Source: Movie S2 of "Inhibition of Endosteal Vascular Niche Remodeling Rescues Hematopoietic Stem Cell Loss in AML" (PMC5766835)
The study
The authors transplant MLL-AF9-driven acute myeloid leukemia (AML) cells into non-irradiated mice and use intravital microscopy, mainly of the skull (calvarium) bone marrow, to follow blood vessels, other stroma and healthy blood-forming cells as the disease progresses.

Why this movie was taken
It is part of the basic description of vessels in living, anaesthetised leukemic mice. The mouse is Flk1-GFP, in which phenotypic endothelial cells, lining the marrow vessels, express GFP. Single panel; the GFP signal is shown in inverted grey, so black means strong GFP. Leukemia cells and blood dye are not mentioned as displayed. Each frame is a maximum projection of a 3D stack, taken every 90 s for 90 min; the printed clock runs from 0 to 88 min. The red circle, and red arrows where present, were added by the authors to mark the area of interest. No scale bar is visible in the frames supplied.

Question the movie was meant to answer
How do GFP-positive endothelial cells in the marrow of a leukemic mouse look and behave over about an hour and a half?

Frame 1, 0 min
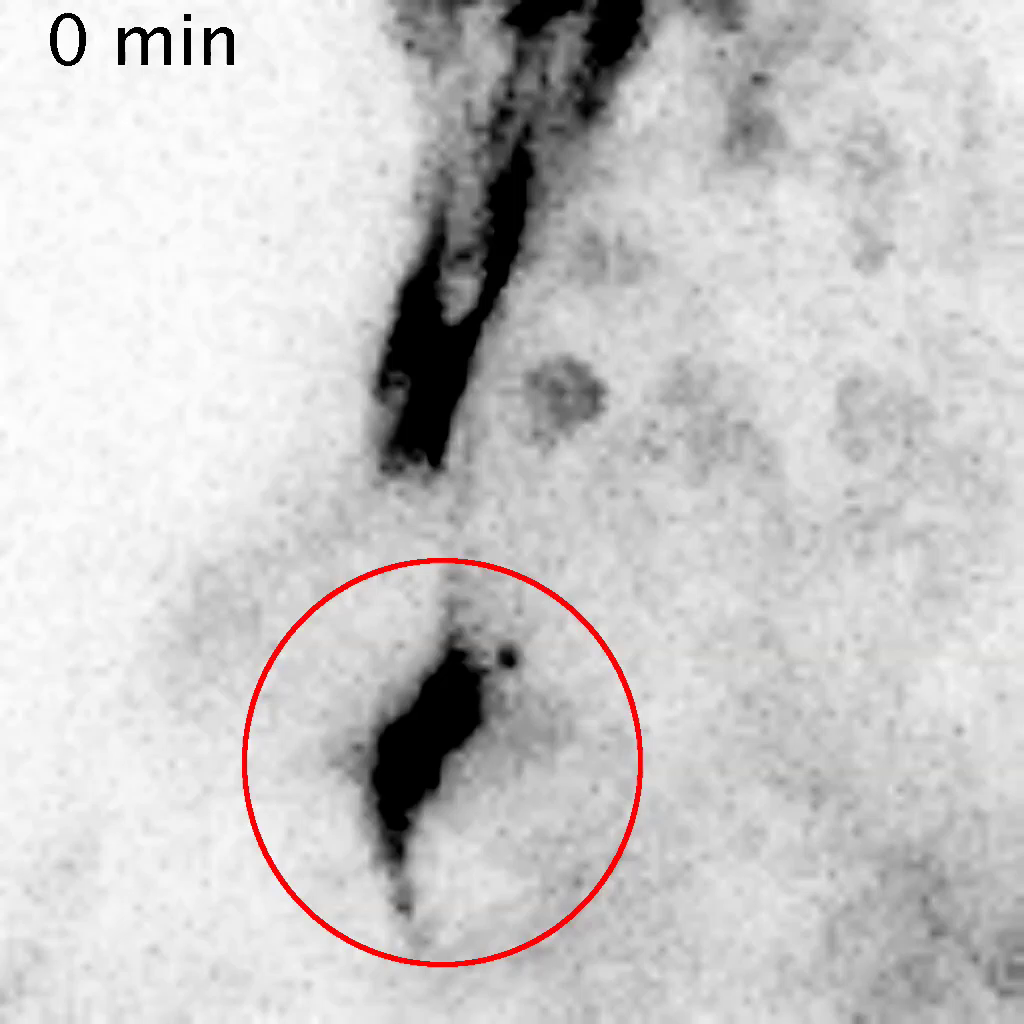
Endothelial cells line the marrow vessels as a thin, continuous sheet that carries blood, controls cell traffic and supplies signals to neighbouring blood-forming cells. They depend on VEGF signalling through Flk1 (VEGFR2), and here the Flk1-GFP reporter marks them. In a healthy mouse recorded for the same study, strongly GFP-positive cell bodies hold their places along the vessel walls for 88 min, joined by thin, dim stretches of lining. AML is known from other work to make marrow vessels abnormal and leaky (PMC5598545), so the movie asks whether individual endothelial cells hold their shape and place.

At the start, strongly GFP-positive endothelium forms an elongated, vessel-like segment along the border between a signal-poor space and hazier marrow. Its two flanks enclose a paler space and merge into a blunt end. That space is narrower than one of the faint marrow cells, so the segment could be a very narrow vessel, or elongated endothelial cells overlapping along one wall of a wider vessel. Beyond a gap, roughly in line, sits a bright endothelial cell, or tight cluster, with a thick body and tapered ends. Its spindle shape suggests it is still attached and spread, and a small GFP-positive dot beside one end could be a process tip or a shed fragment.

The gap need not be a break: a barely visible strand enters it, and dim lining separates bright cell bodies in the healthy vessel too. Without blood dye, perfusion cannot be judged. The faint rounded cells in the marrow are of uncertain identity, either weakly GFP-positive or autofluorescent.

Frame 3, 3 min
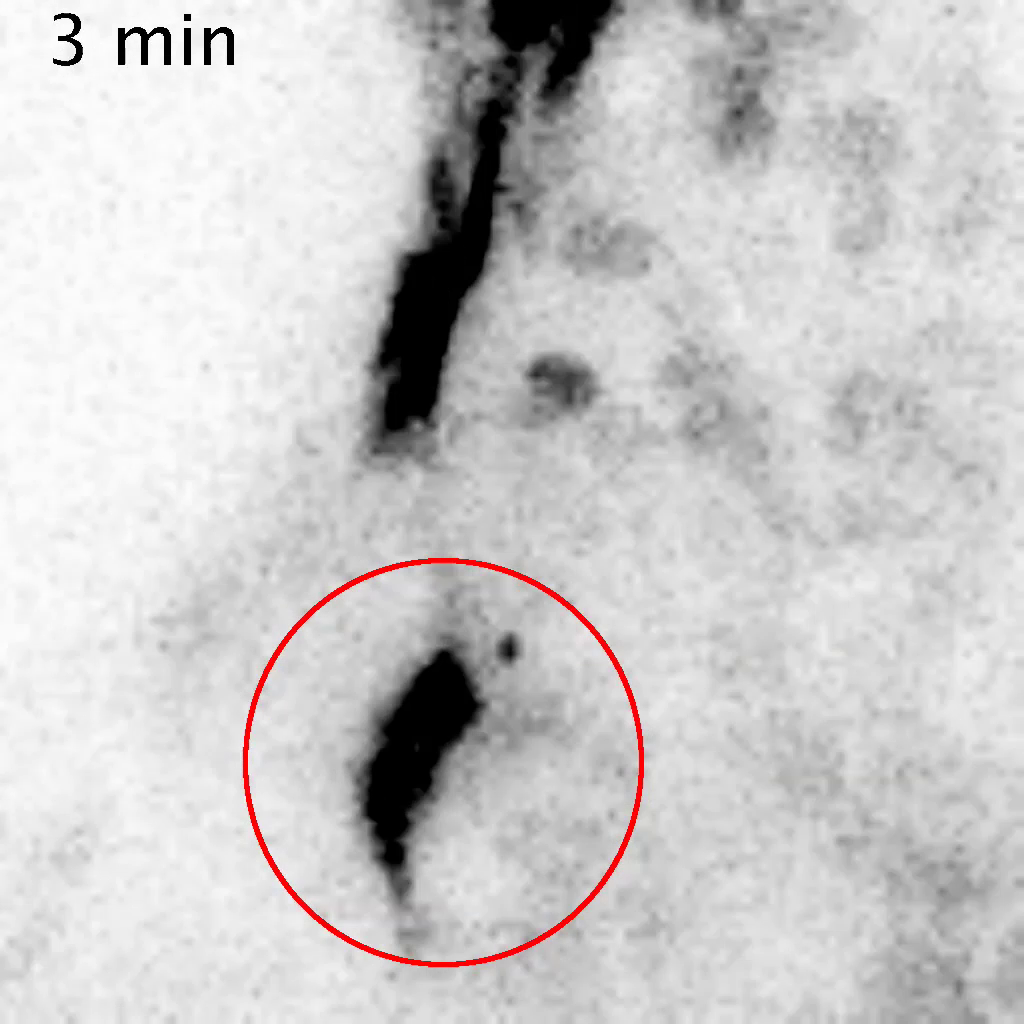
The endothelial cells of the vessel segment appear to draw together, as the two strongly GFP-positive flanks now meet along much of what was a paler space. The space is already partly filled at 1 min and nearly gone by 3 min. If it was lumen, the vessel may be narrowing locally, through cell-shape change or a fall in pressure. A shift in depth or tilt is at least as likely, because the segment's GFP signal falls by nearly a fifth over the same 3 min, the haze of the marrow behind it lightens too, and the surrounding tissue moves slightly in the direction in which the blunt end retreats.

The isolated endothelial cell or cluster does not shrink: its strongly GFP-positive body keeps its size and place. Only the tip facing the segment changes, from a point to a blunter end, which hints at retraction of that process without showing detachment; the thin tail at the other end remains. The dot persists beside it with a clearer gap, which slightly favours a separate fragment, although a thin, dim tether could be missed. The gap between segment and cell remains unbridged by strong GFP.

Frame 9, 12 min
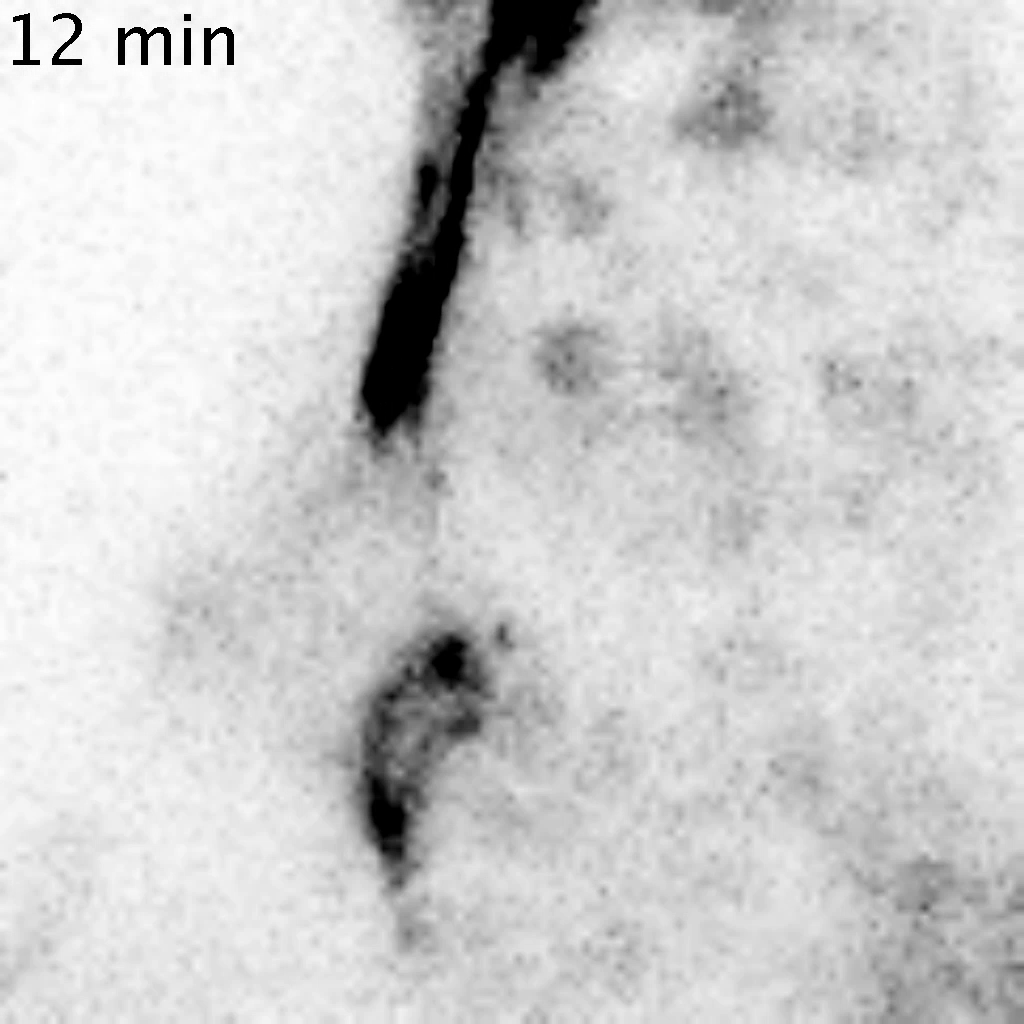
The isolated endothelial cell or cluster is losing GFP from its interior while largely keeping its outline and place. The signal first thins around mid-body at 4–6 min, leaving a rounded mass at one end and an elongated part at the other. By 12 min it is a patchy rim with two bright poles around a paler centre. This is unlike migration or simple shrinkage. It could be early injury, with GFP leaking through a damaged membrane or the cell breaking up internally, but a flattening cell, an enlarging vacuole or two cells separating would look similar.

Between 3 and 12 min the cell's strongly GFP-positive area falls by more than 60%, while the vessel segment loses only about a tenth of its own, which argues against a purely general loss of signal, although saturation could hide part of the segment's dimming. A nearby rounded cell also fades, so a depth shift may contribute.

The thin tail persists, so any process retraction is limited to the tip facing the segment. The dot beside the cell grows fainter, and the segment's flanks stay closely apposed without narrowing much further.

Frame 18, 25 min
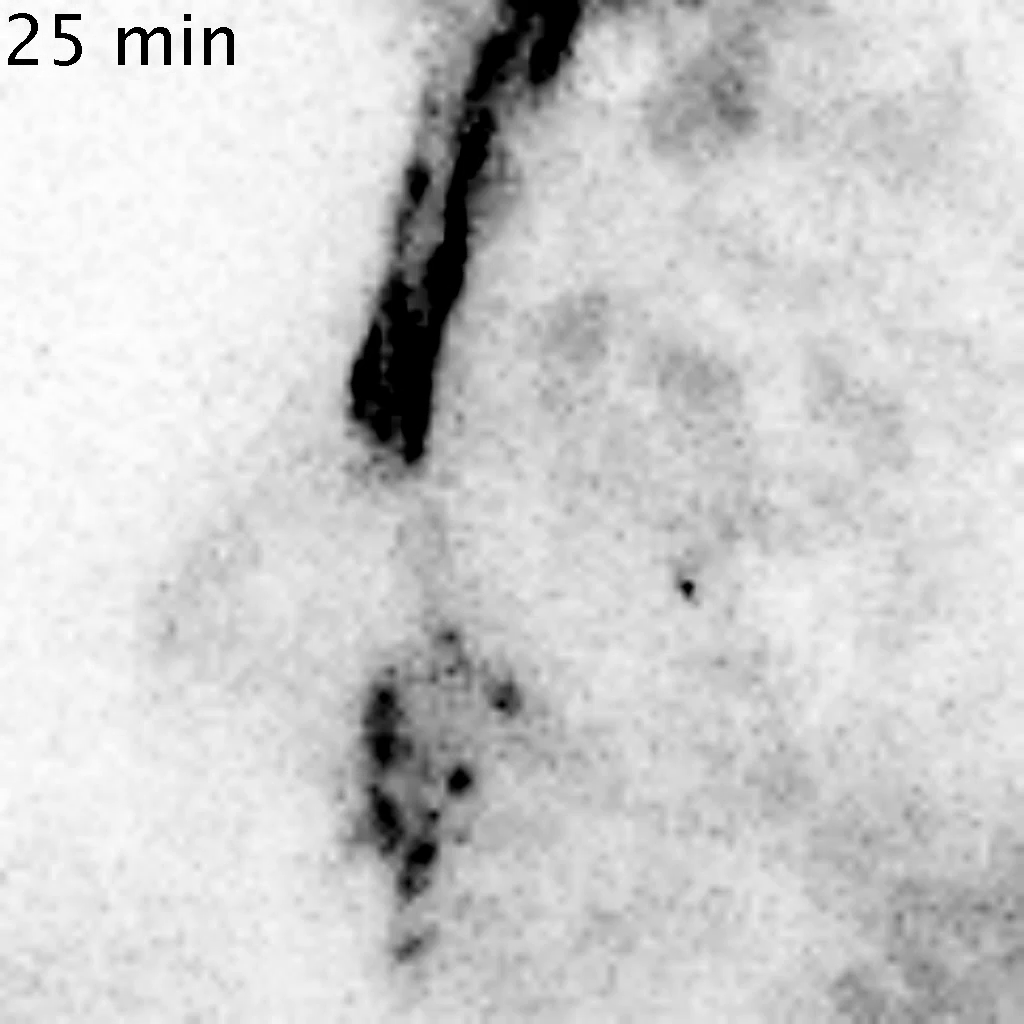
The isolated endothelial cell or cluster is breaking up: its GFP, a continuous patchy rim at 12 min, is now a set of separate clumps. The pole facing the vessel segment disperses first, turning granular by 16–18 min, and compact, rounded bodies stand clear of the main mass from 21 min. This strengthens the injury reading and fits apoptotic fragmentation, though without a death marker, a macrophage packing engulfed GFP into phagosomes remains possible. Simple flattening or a single vacuole now explains it less well. A bright speck appears in the marrow at 22 min, but it was not seen leaving the cell.

A faint strand now spans the gap, so dim endothelium or a stretched process may link the segment and the cell.

The segment stays strongly GFP-positive, but its flanks part again and its blunt end becomes streaky. The earlier closure therefore was not lasting, and could reflect reversible narrowing, cell-shape change or shifting projection. Whether these cells are also being damaged is unclear.

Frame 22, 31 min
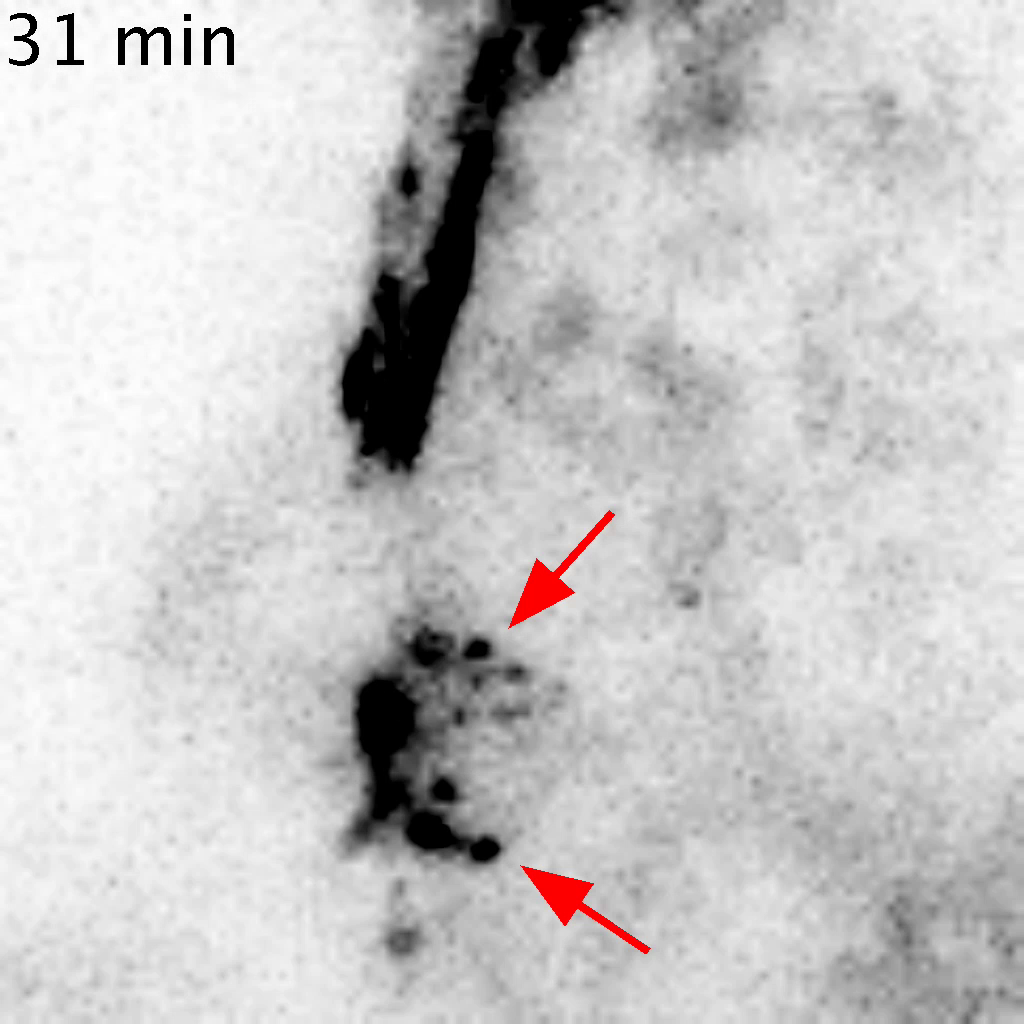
The damaged-looking endothelial cell or cluster is still actively changing shape: its GFP gathers into a dense body while small rounded lobes form on the marrow-facing side. The clumps along the opposite flank thicken and rejoin between 28 and 31 min, so my "separate clumps" at 25 min may have overstated the break-up, since dim cytoplasm probably still linked some of them. Part of this regain is not the cell's own: the vessel segment brightens by about a fifth over the same 3 min and the marrow haze deepens, as a depth shift would do. By 31 min compact bodies project from both ends, where the authors' arrows point, and the far one joins the main mass through a narrow neck.

The lobes resemble blebbing, in which cortical contraction drives cytoplasm outward where membrane detaches from actin, as in apoptosis. Short living protrusions or a macrophage carrying GFP remain possible. Because the brightness is partly shared with the segment, it cannot tell us whether GFP has leaked; the new shapes are the firmer evidence.

The distal tail is now a faint, apparently separate dot, suggesting retraction or severing. The strand across the gap is no longer distinct, weakening the case for a stable bridge. The vessel segment persists, its flanks still parted; the marrow speck stays put, then fades.

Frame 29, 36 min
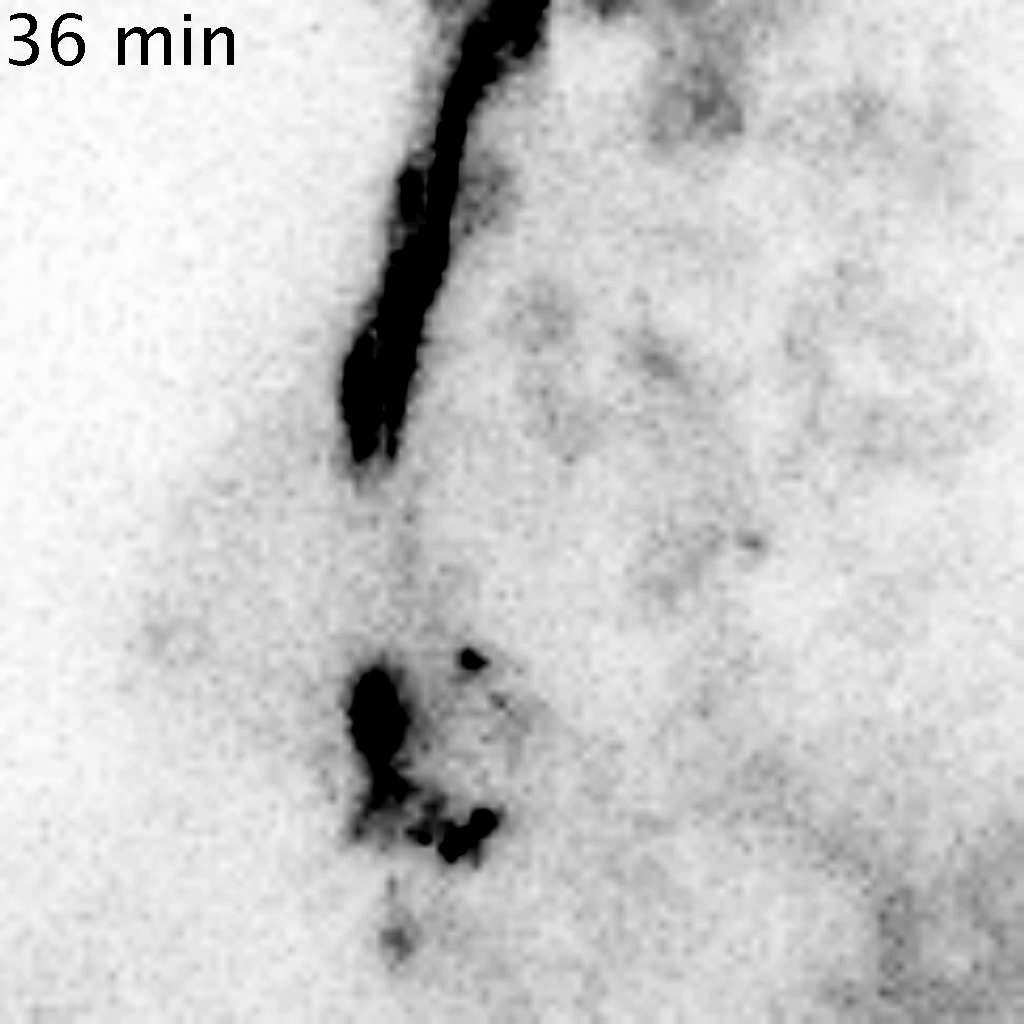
The damaged-looking endothelial cell is breaking into compact bodies, most clearly on its marrow-facing side. Between 31 and 33 min the granular cluster at the pole nearest the vessel segment largely disappears, leaving one bright dot. At the far pole, the chained lobes become several distinct rounded bodies by 33–34 min, then crowd into an irregular clump by 36 min, still joined to the dense main body by granular GFP. Such loss and regrouping fits apoptotic bodies being shed and shuffled. The remaining pieces partly outline a pale, rounded space, which could be an unlabelled phagocyte handling the debris, but a swollen vacuole or large dim bleb would look similar.

The vessel segment slims again as its marrow-side flank closes on the other, while the dying-looking cell barely moves, so simple sideways drift is unlikely. The segment's GFP signal drops by about a fifth as it slims, and so far its marrow-side flank has tended to swing in and out as the marrow haze lightens and deepens. A depth or tilt change is therefore a better explanation than reversible narrowing. A faint thread still rises from the distal dot, so my suggestion that it was severed was premature.

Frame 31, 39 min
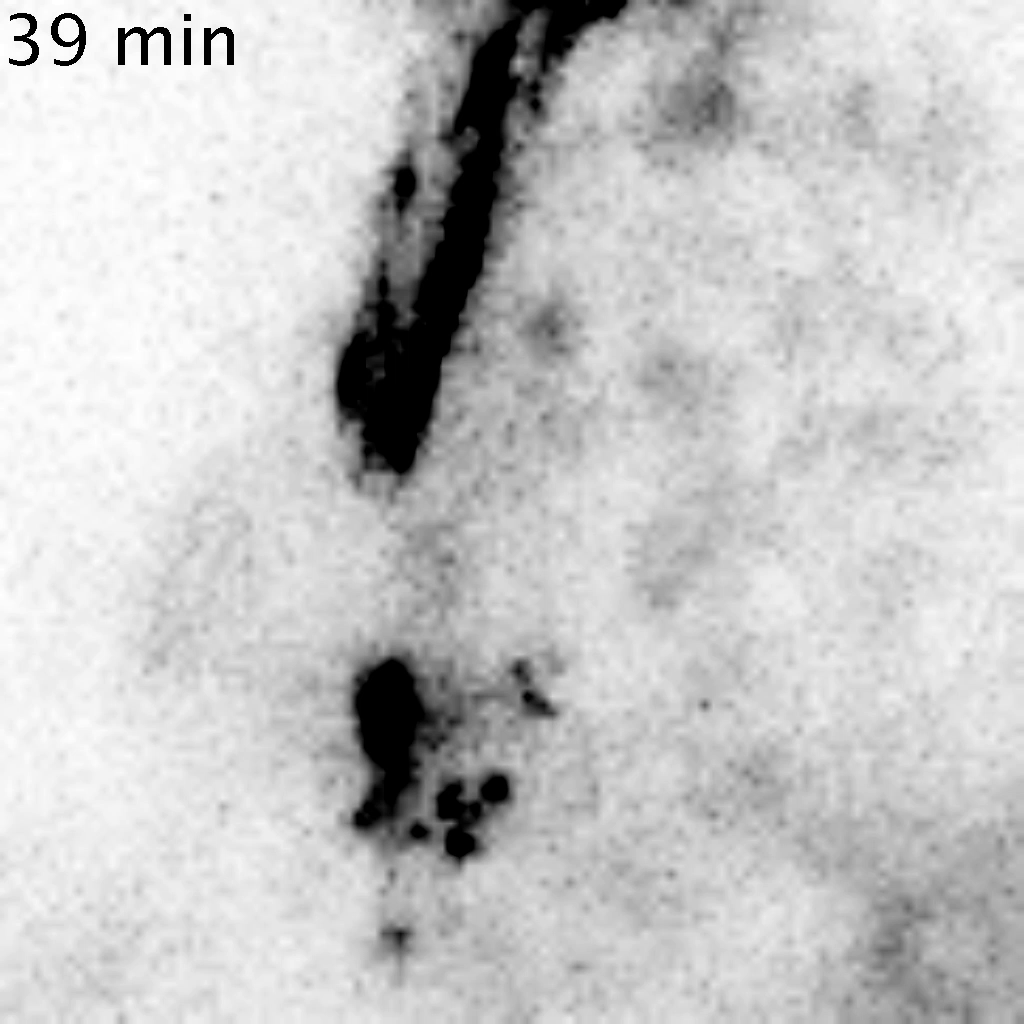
The damaged-looking endothelial cell has moved from a connected clump to discrete rounded bodies at its far pole. The irregular mass there loosens by 37 min, and by 39 min it is a cluster of small, smooth, strongly GFP-positive spheres, mostly set apart from the dense main body. Rounding into sealed pieces that keep their GFP fits apoptotic bodies better than membrane rupture, which should release soluble GFP.

Near the other pole, the single bright fragment moves deeper into the marrow and appears as two or three smaller pieces, while the main body barely shifts. Fragments therefore move independently of the tissue, probably carried by an unlabelled phagocyte or displaced by neighbouring cells. The pale space is less clearly outlined, so it adds little support for a phagocyte.

The vessel segment's flanks part again between 37 and 39 min, mainly because the marrow-side flank swings outward. The segment's GFP signal jumps by about a third in that one step, more than the dying-looking cell's, and new faint structures enter the projection, so this again looks more like a depth change than a vessel reopening. The segment itself shows no comparable fragmentation.

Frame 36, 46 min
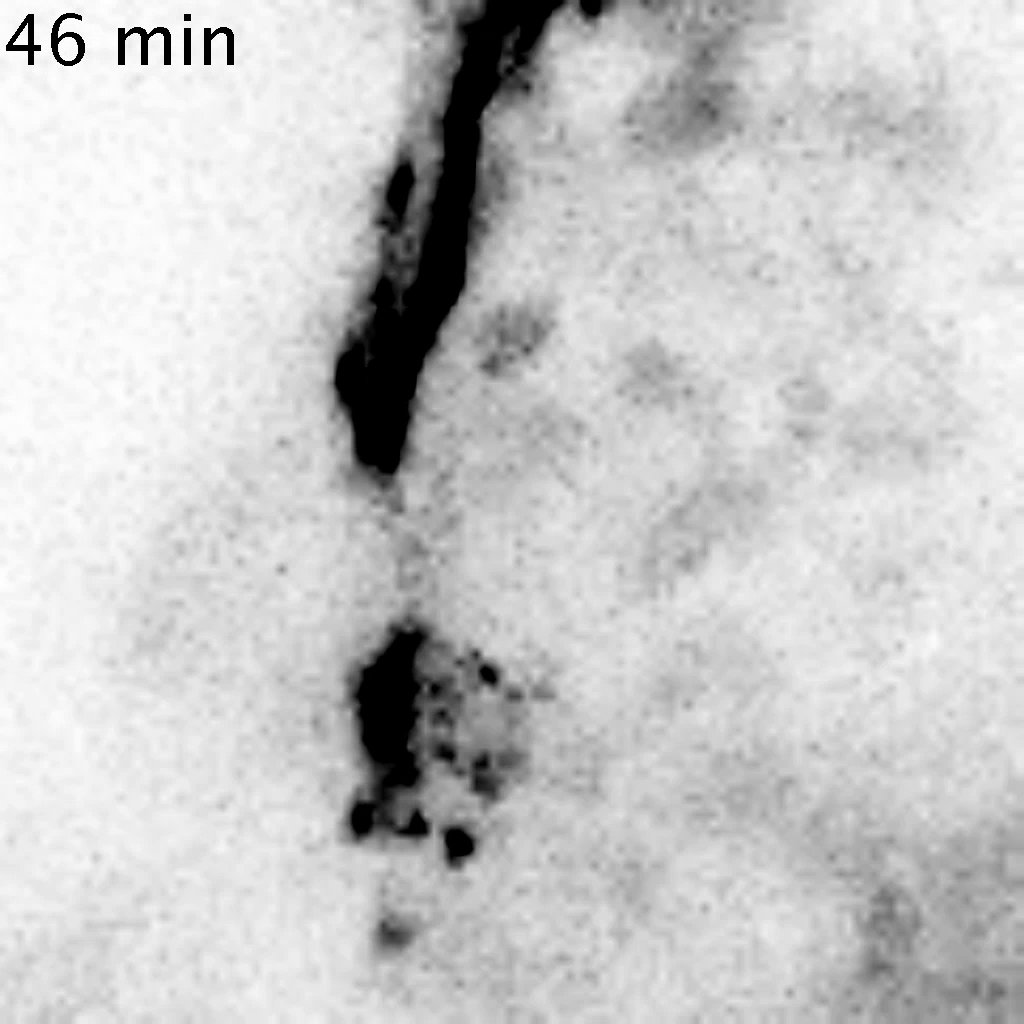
The dying-looking endothelial cell is passing from a few large spheres to many small GFP-positive granules on its marrow side. The spheres at its far pole stay distinct through 40 min. Those on the marrow side then draw into an arc by 45 min and break into dimmer pieces by 46 min, while three compact spheres persist in a row at the far pole. From 42 min, fragments from both poles again outline a rounded pale space, and by 46 min fine granules line its near side. This revives the idea of an unlabelled phagocyte gathering debris, although a dim swollen remnant could look similar. The fragment I described as moving deeper into the marrow now lies closer to the main body, so it is being shuffled rather than steadily carried away.

The dense body extends toward the vessel segment, and faint signal spans the gap again, so a dim link may survive. The segment stays unfragmented, its flanks closing together once more. Beside it, a faint marrow cell changes from rounded to elongated, probably a motile haematopoietic cell, but it does not approach the debris.

